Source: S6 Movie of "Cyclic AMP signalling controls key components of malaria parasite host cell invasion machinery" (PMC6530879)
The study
The authors conditionally delete genes of the cyclic AMP pathway in blood stage Plasmodium falciparum, the malaria parasite, grown in human erythrocytes, and test what the pathway does during the blood cycle. PKAc is the catalytic subunit of the parasite's cAMP-dependent protein kinase.

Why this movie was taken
It shows merozoites of the PKAc-HA:loxP line treated with rapamycin (RAP), which induces DiCre to cut out the sequence encoding the kinase's catalytic domain. Separate movies show the DMSO-treated control and the corresponding ACβ line. Purified schizonts were mixed with uninfected erythrocytes, and the film shows merozoites released from a schizont among erythrocytes. Single panel, differential interference contrast (DIC), grey scale; no fluorescent marker is described for these videos. Images were acquired every 150 ms for at least 8 min; the file has 167 frames, so about 2.9 s per frame by the printed clock (0:00:00 to 0:07:58, read as h:mm:ss). Scale bar 5 µm.

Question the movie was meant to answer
How do merozoites lacking PKAc behave towards the erythrocytes around them, and what happens to those erythrocytes over time?

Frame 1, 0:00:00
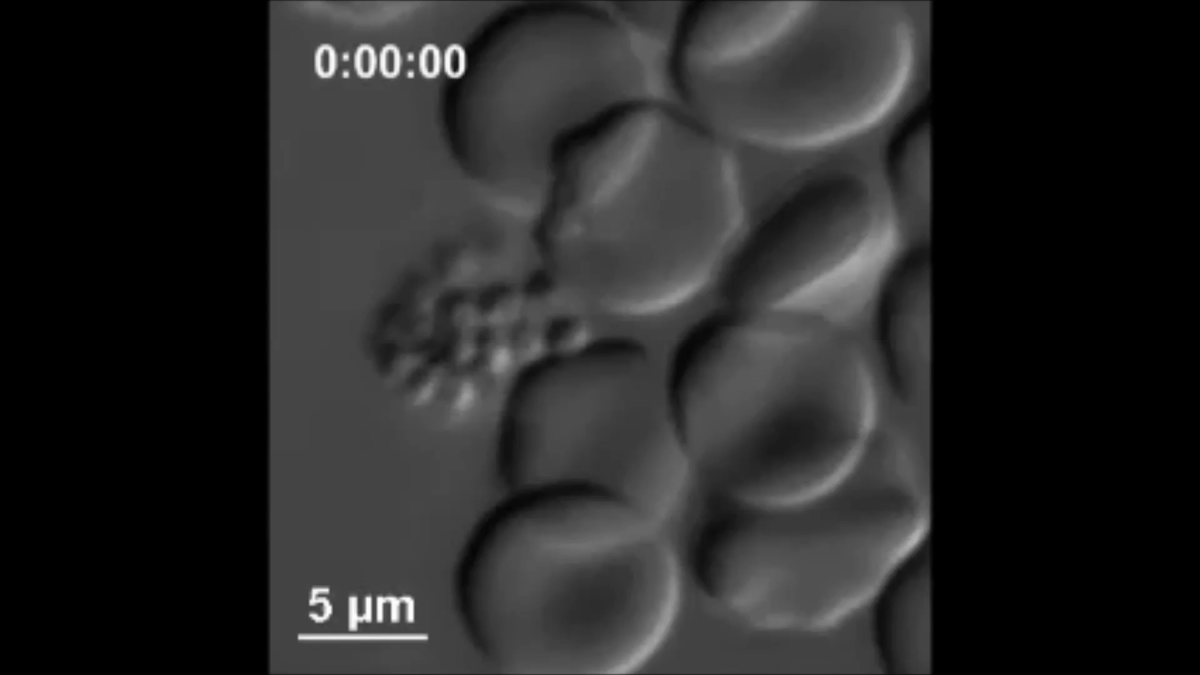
The system is a malaria parasite at the handover between host cells: a mature schizont has just released its merozoites beside uninfected erythrocytes. In wild-type parasites, egress is triggered by cGMP-dependent kinase PKG. A merozoite then sticks to an erythrocyte, deforms its membrane, turns its apical end inward, and discharges rhoptry proteins into the host. AMA1 binds the inserted RON complex to form a tight junction, and an actomyosin motor drives the parasite in, usually within about half a minute. The erythrocyte often then crenates (echinocytosis) and later recovers. PKAc is known to phosphorylate the AMA1 cytoplasmic tail, so deleting its catalytic domain tests which of these steps need cAMP signalling.

Now the merozoites form a loose cluster of roughly 1 µm bodies with no intact host outline around them, so the schizont has probably already ruptured and egress does not appear blocked. Those at the cluster's edge already lie against two neighbouring erythrocytes, though contact alone does not show attachment. Most erythrocytes are smooth, several showing their central dimple. The one above the cluster has an uneven margin facing the parasites, and a more distant cell is scalloped; whether either shape reflects parasite contact or predates egress cannot be told from one frame.

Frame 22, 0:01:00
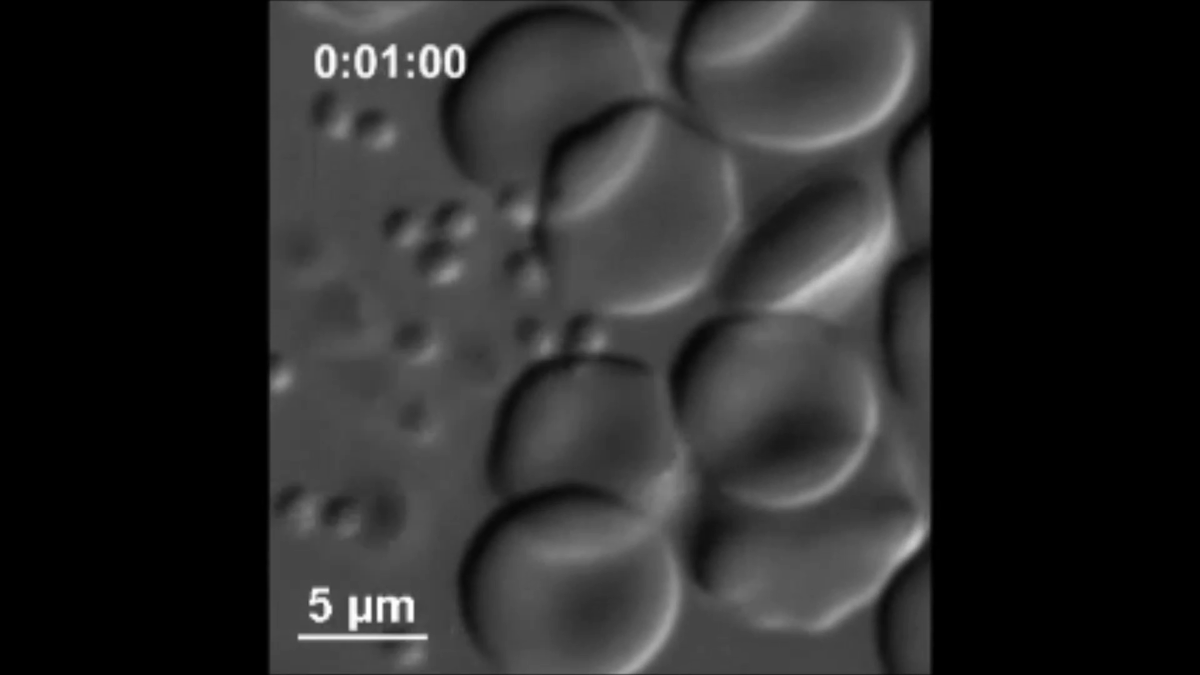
The freed merozoites scatter, and those that reach erythrocytes adhere and dent the membrane without going in. A core of the cluster still holds together at 11 s, but by about 20 s it has broken into separate, similar-sized parasites, completing egress and dispersal. Residual egress forces and Brownian drift probably spread them; merozoites can also glide on a surface (PMC13212327), but here a small group comes to rest beside the upper erythrocyte and barely moves.

One or two merozoites stay at the upper margin of the erythrocyte below the release site for most of the minute, suggesting adhesion, though individuals cannot be traced with certainty. The erythrocyte above them smooths its uneven margin early, then dents again at about 41 s beside parasites. That makes its initial unevenness more likely a passing deformation than a fixed shape. Early adhesion and host deformation therefore probably survive loss of PKAc.

No merozoite is seen entering, and no touched cell has crenated. In wild-type parasites, contact to full entry takes only about 20–25 s (PMC4344246), and in the matching DMSO film entering parasites are marked from 0:46. The distant scalloped cell is unchanged, so its shape probably predates this release.

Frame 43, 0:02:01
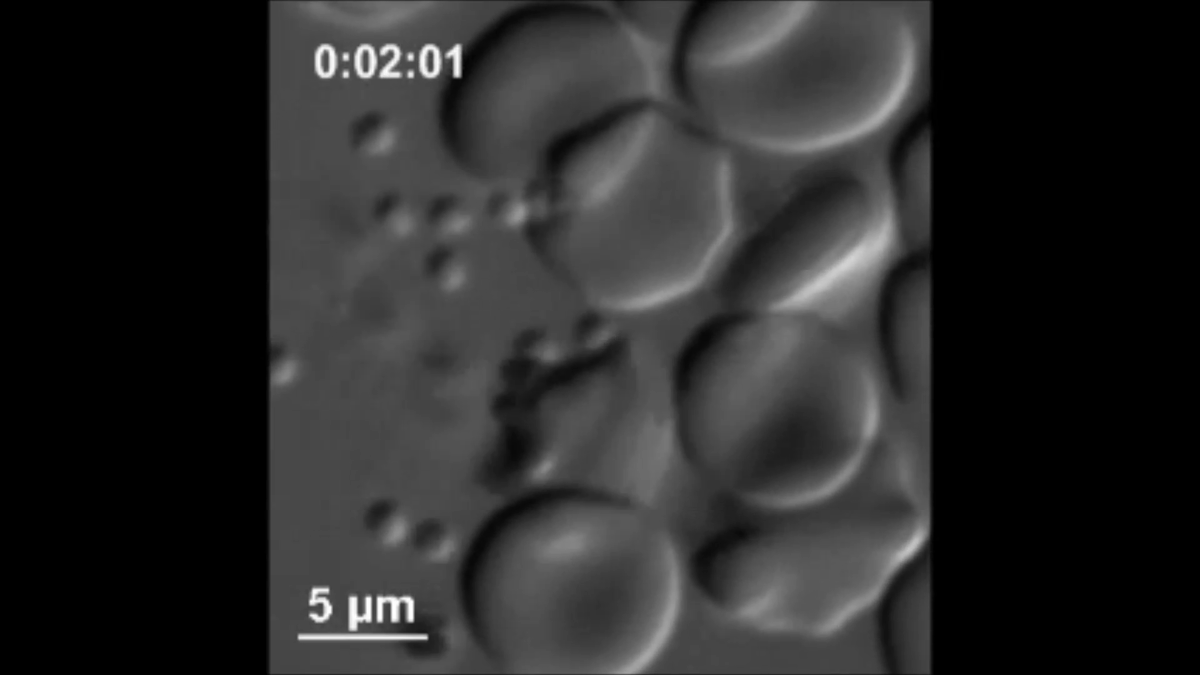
The erythrocyte below the release site now crenates while its merozoites stay outside, so the parasites can evidently provoke the host cell without visible entry. The cell is still smooth at 1:09. By 1:20 its membrane notches beside the attached merozoites, by 1:32 its outline is angular, and by 2:01 the parasite-facing side has shrunk into folds and dark knobs, probably spicules, though some could be out-of-focus merozoites.

The upper erythrocyte is meanwhile deformed hard. From about 1:18 to 1:41 its margin folds and springs around a merozoite, then the movement stops abruptly, leaving the cell drawn to a point with a parasite nested in its edge. In other work such deformation needs EBA/Rh ligands and the parasite's actomyosin motor (PMC4344246), so both probably still act here, and the stop without entry puts the fault later.

Elsewhere, echinocytosis needs RH5–basigin binding, persists when AMA1–RON2 binding or actin is blocked (PMC4344246), and is attributed to rhoptry lipid entering the host membrane (PMC8206130). The PKAc-null defect therefore probably lies at junction formation or entry, though secretion is not visible here.

The scalloped cell shifts its near end between about 1:12 and 1:35 without a parasite in view; other untouched neighbours keep their shape, arguing against a general medium effect.

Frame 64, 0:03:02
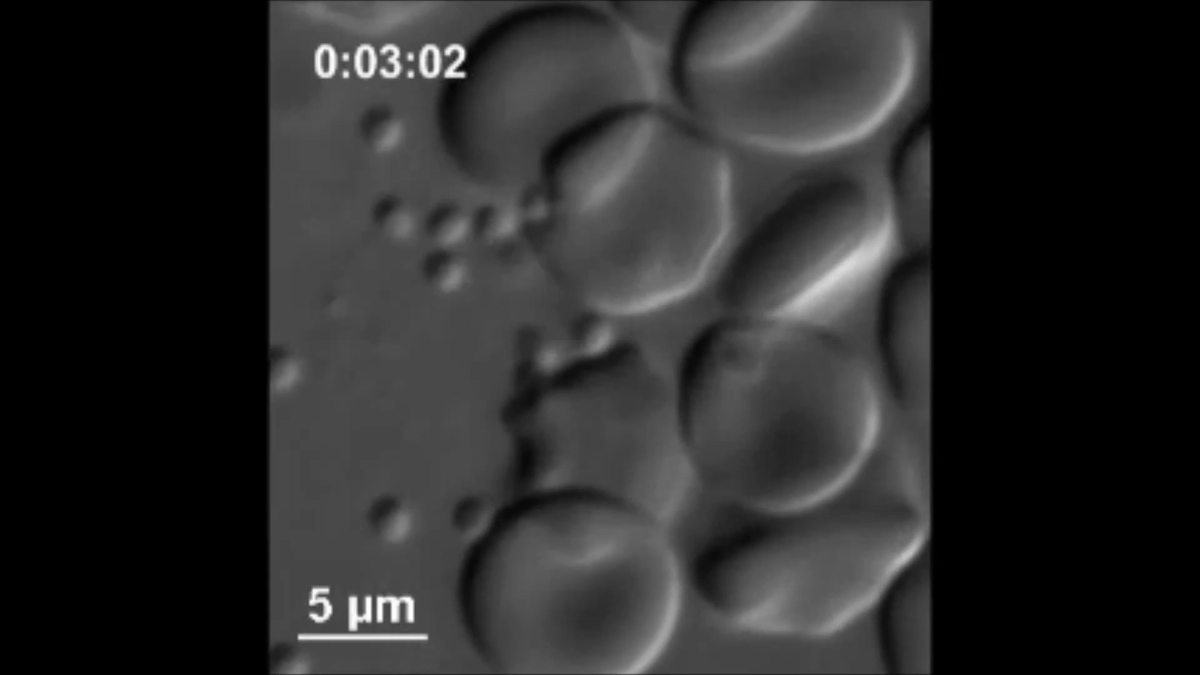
The crenated erythrocyte stays distorted while its merozoites remain outside, so the response now outlasts a typical wild-type entry with no invasion to show for it. Its body spreads back out somewhat after 2:01, but the parasite-facing edge keeps its notches and knobs, and at least two merozoites still sit on its upper margin at 3:02. Calcium-driven potassium and water loss is an obvious idea, but chelating host calcium (PMC4344246) or blocking the Gardos channel (PMC8206130) does not prevent echinocytosis; rhoptry lipid added to the host membrane is the favoured cause, and is not visible here.

The upper erythrocyte remains angular, its merozoite nested in the edge but not sinking in. Another merozoite reaches the smooth lower erythrocyte by 2:12 and stays, suggesting at least weak binding; that cell's outline barely changes, so contact need not trigger rapid crenation.

The erythrocyte to the right keeps a round outline but begins to lose its biconcave dimple: the dimple's shading falls by about a quarter by 3:02, while the smooth lower cell's is unchanged. A surface irregularity appears there from 2:12 and is more distinct by 3:02, probably a merozoite above or below the cell or a membrane fold; entry cannot be judged.

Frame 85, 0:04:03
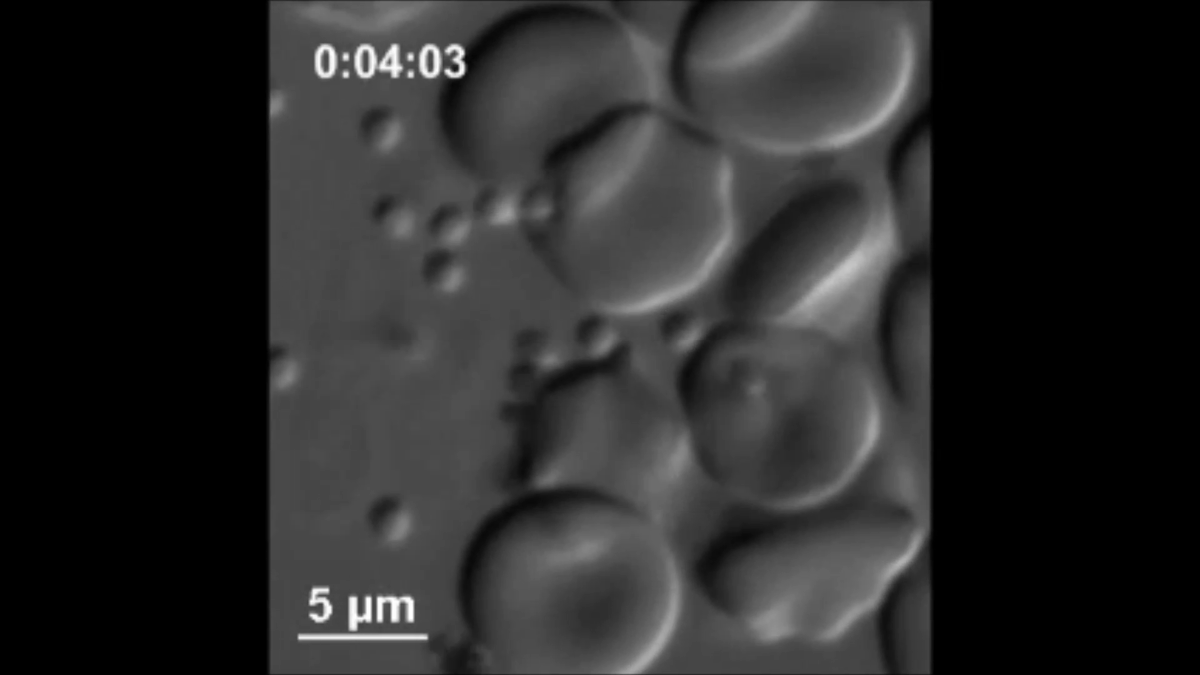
The host response persists and probably deepens, while no parasite is seen completing entry. The crenated erythrocyte keeps its spiculed edge, its body looks more folded by 4:03, and merozoites still sit outside its upper margin. The upper erythrocyte stays angular, with a whole, roughly 1 µm merozoite lodged at its edge. This still fits adhesion and host signalling without productive entry.

Not every contact holds. The merozoite beside the smooth lower erythrocyte leaves by about 3:35; that binding was weak or incidental, and the cell never crenated.

The right erythrocyte's irregularity becomes ring-like at 3:10–3:24, fades by 3:51, then returns by 4:03, each time within about half a micrometre of the same place. A body held at one site fits better than a merozoite drifting past. It could be bound to the upper or lower face, embedded, or inside; marked entering parasites in the DMSO film look much the same, so this view cannot separate them. The cell's dimple shading is by now about a third weaker, so the host may already be responding. Another merozoite settles at its margin by 3:51.

The already scalloped erythrocyte becomes more deeply lobed by 4:03 without visible parasite contact, so some shape change may come from unseen merozoites or general cell stress.

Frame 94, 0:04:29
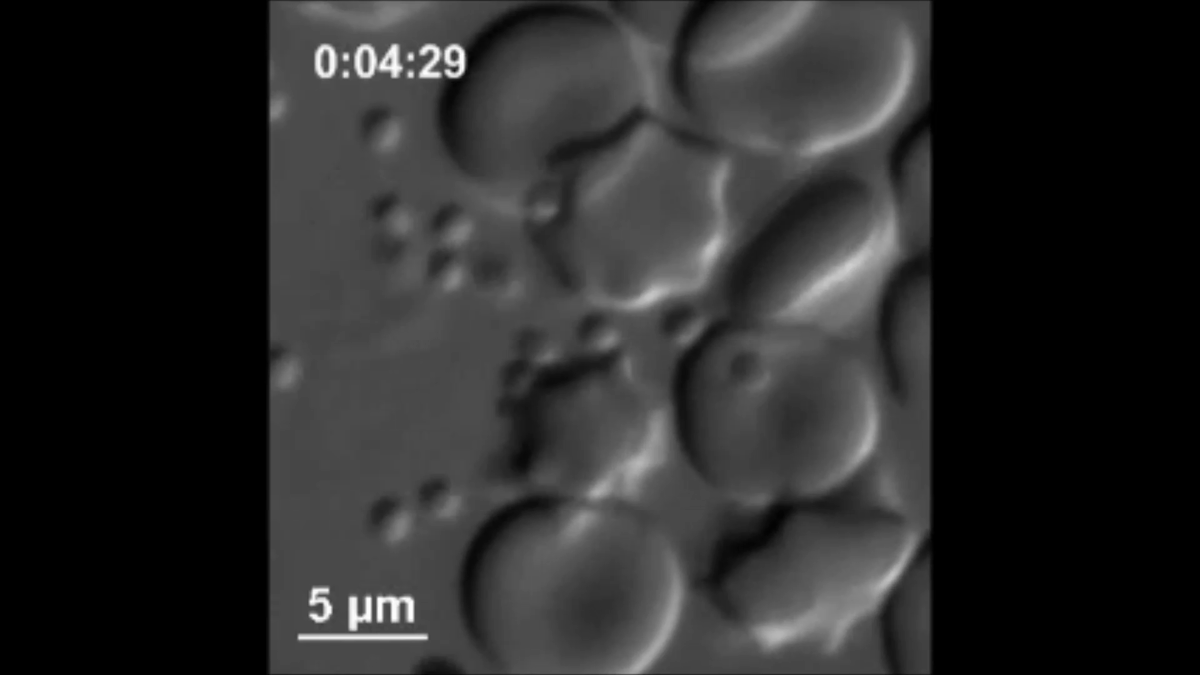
The upper erythrocyte now crenates outright, so its angular outline was probably an early response. Its far margin begins to ripple by about 4:12 and is scalloped by 4:29 as the cell starts to draw in, while a whole merozoite stays at its parasite-facing edge without sinking in. It crenates more than two minutes after that face was vigorously deformed, far later than the first host, perhaps because the stimulus was weaker or came later.

The first crenated erythrocyte contracts again: its far side draws away from the right erythrocyte and sharpens into folds as merozoites remain along its upper edge. Continued delivery of parasite lipid or protein to its membrane could do this, but none is visible.

The right erythrocyte keeps a round outline although its ring-like spot fades and returns at the same site, so a parasite is probably held there. Its dimple has lost about half its shading while the smooth lower cell's is unchanged, so this host is changing shape before any crenation.

The already scalloped cell gains a jagged edge and pulls in its near side without visible parasite contact, so not all crenation here can be credited to attachment, though several neighbours remain smooth.

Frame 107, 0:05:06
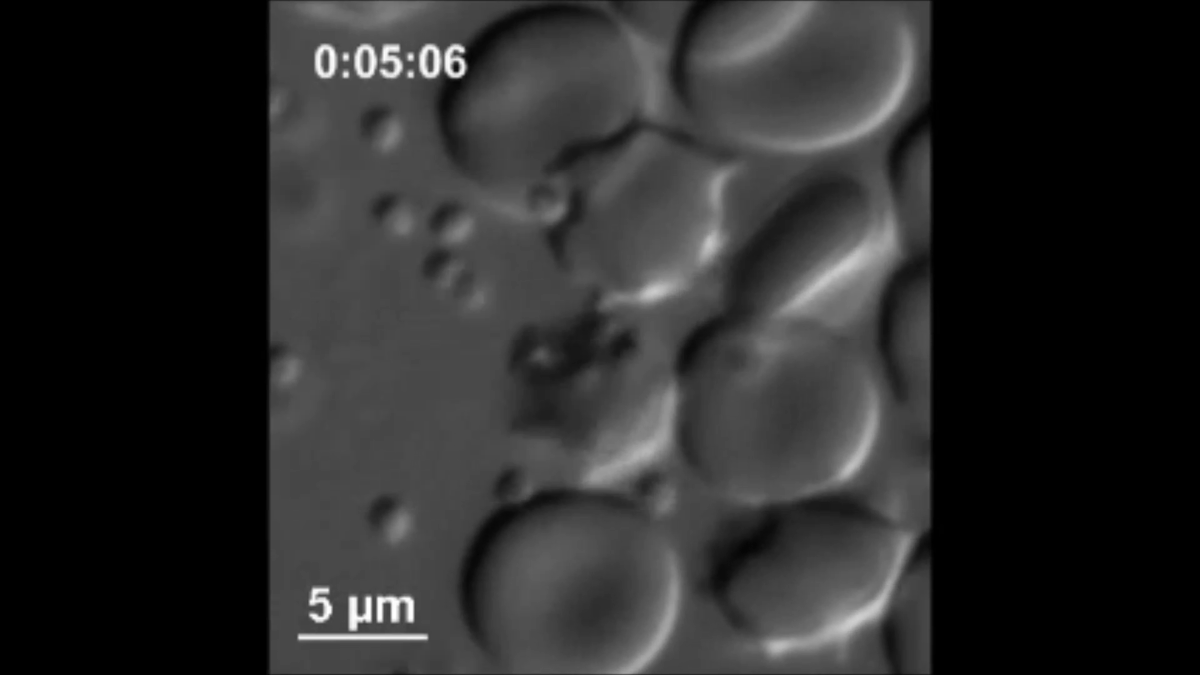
The first crenated erythrocyte stays distorted and rocks abruptly, with merozoites still on its surface, so these attachments probably withstand the movement. Between 5:01 and 5:06 its body tilts and its near edge lifts off the smooth lower erythrocyte, turning the parasite-bearing side into a dark, knobbed cluster. A spiculed cell with little grip on the substrate could tip this way; overlap and focus make entry impossible to judge, but merozoite-sized bodies remain visible there.

The upper erythrocyte remains scalloped and keeps narrowing, its merozoite still outside. From 4:41 its lower edge draws to a point toward the merozoites on the crenated cell, perhaps because one bridges both hosts.

Two merozoites now lie against the smooth lower erythrocyte, one there since about 4:34, without visible crenation; the second appears as the merozoite at the right cell's margin leaves, so it may be the same one.

The right erythrocyte keeps its round outline as its spot fades in place, but about two-thirds of its dimple shading is gone, so it is losing its biconcave shape without crenating. The distant scalloped cell loses some of its jaggedness while its near side pulls in further, so it is rounding up rather than returning to its earlier spread shape.

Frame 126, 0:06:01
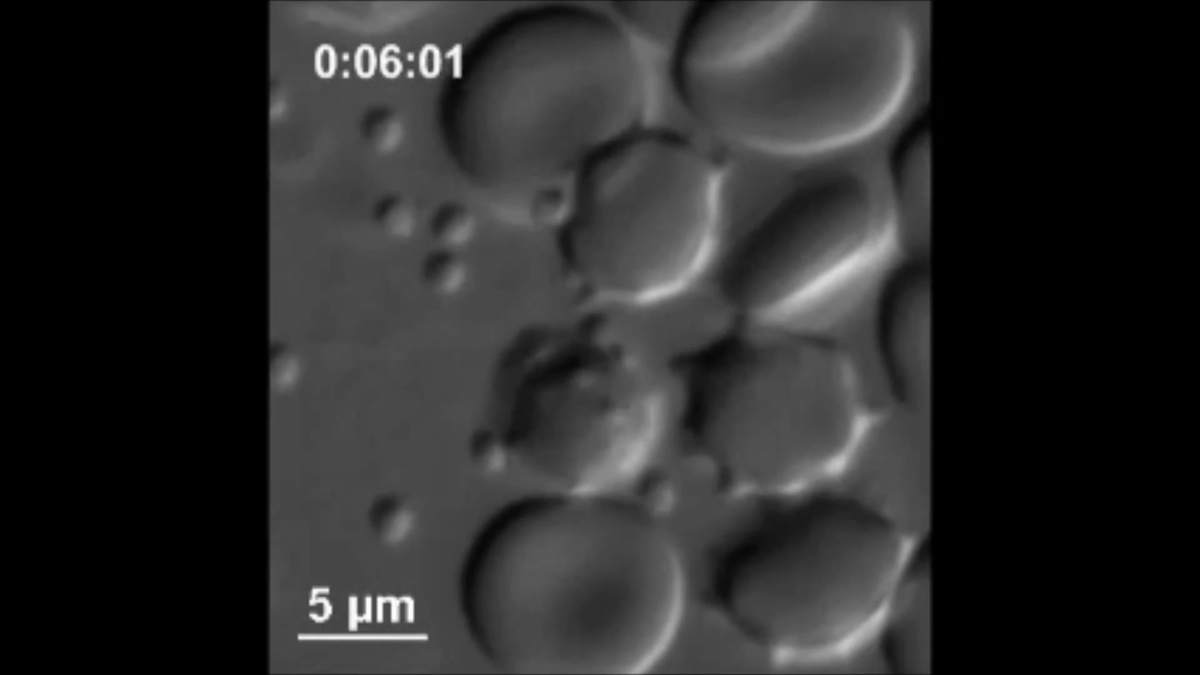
A third erythrocyte, the right one, now crenates, so the host response spreads among the cells near the released merozoites without visible entry. Its outline is still round at 5:24, turns angular by 5:35, and carries spicules along its far and lower margins by 5:52. Its dimple had almost gone beforehand, and its spot stayed at one site until about 5:24, so a parasite held there is a likely trigger, though general stress cannot be excluded. No internal parasite is seen afterwards, but in the DMSO film invaded hosts also hide theirs as they round up, so this does not rule out entry.

The upper erythrocyte loses its points and folds while narrowing from about 6.1 to 5.7 µm, so it is rounding toward a sphere rather than recovering its disc shape. Its merozoite moves inward with the retreating edge until about 5:30 and stays beside it, so it is probably still attached, but outside.

The first host settles back onto the lower erythrocyte within seconds of its tilt, then rounds up with its knobs still present. One of the two merozoites leaves the smooth lower erythrocyte by 5:24, and one, probably the same, then settles against the first host. The lower cell stays smooth, again suggesting that contact alone is insufficient.

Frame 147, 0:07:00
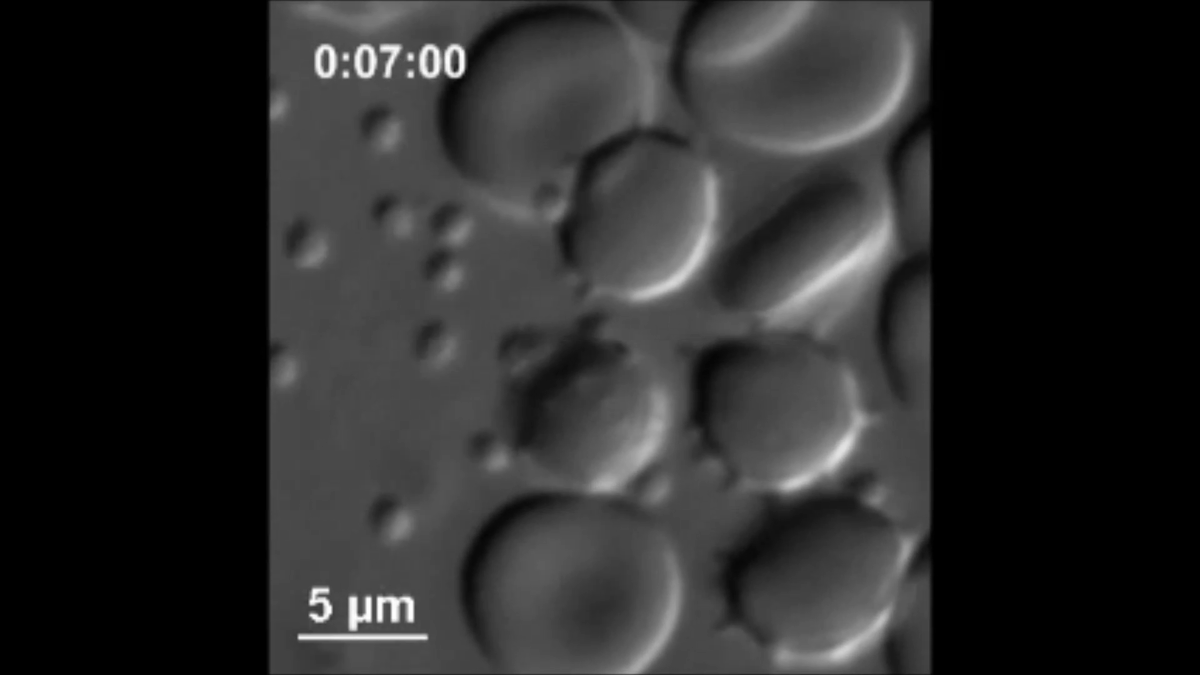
The right erythrocyte moves on from angular crenation to a rounder body with short, discrete spicules, while the upper erythrocyte is already a nearly smooth, near-spherical cell, so hosts are at different stages of a similar response. The right cell's broad corners are drawn in by about 6:21, leaving fine points that persist to 7:00, and its width falls to about 6 µm from about 7.2 µm before crenation. This is echinocytosis deepening: in other work the host passes from surface ripples to a spicule-bearing sphere (PMC8206130). The upper cell loses its remaining far-side corner by about 6:32 but does not widen again, so a smoother margin is not a return to a biconcave disc. Its merozoite stays beside it, still outside.

A merozoite reaches the right cell's lower margin by 6:21, after crenation began, so it cannot be the trigger. By 6:32 it lies between that cell and the scalloped one, and stays. The scalloped cell sharpens into spicules on its opposite side, but its earlier fluctuations prevent attribution to this contact.

The first host rounds further and its folds soften, leaving merozoite-sized bodies projecting outside. No entry is evident.

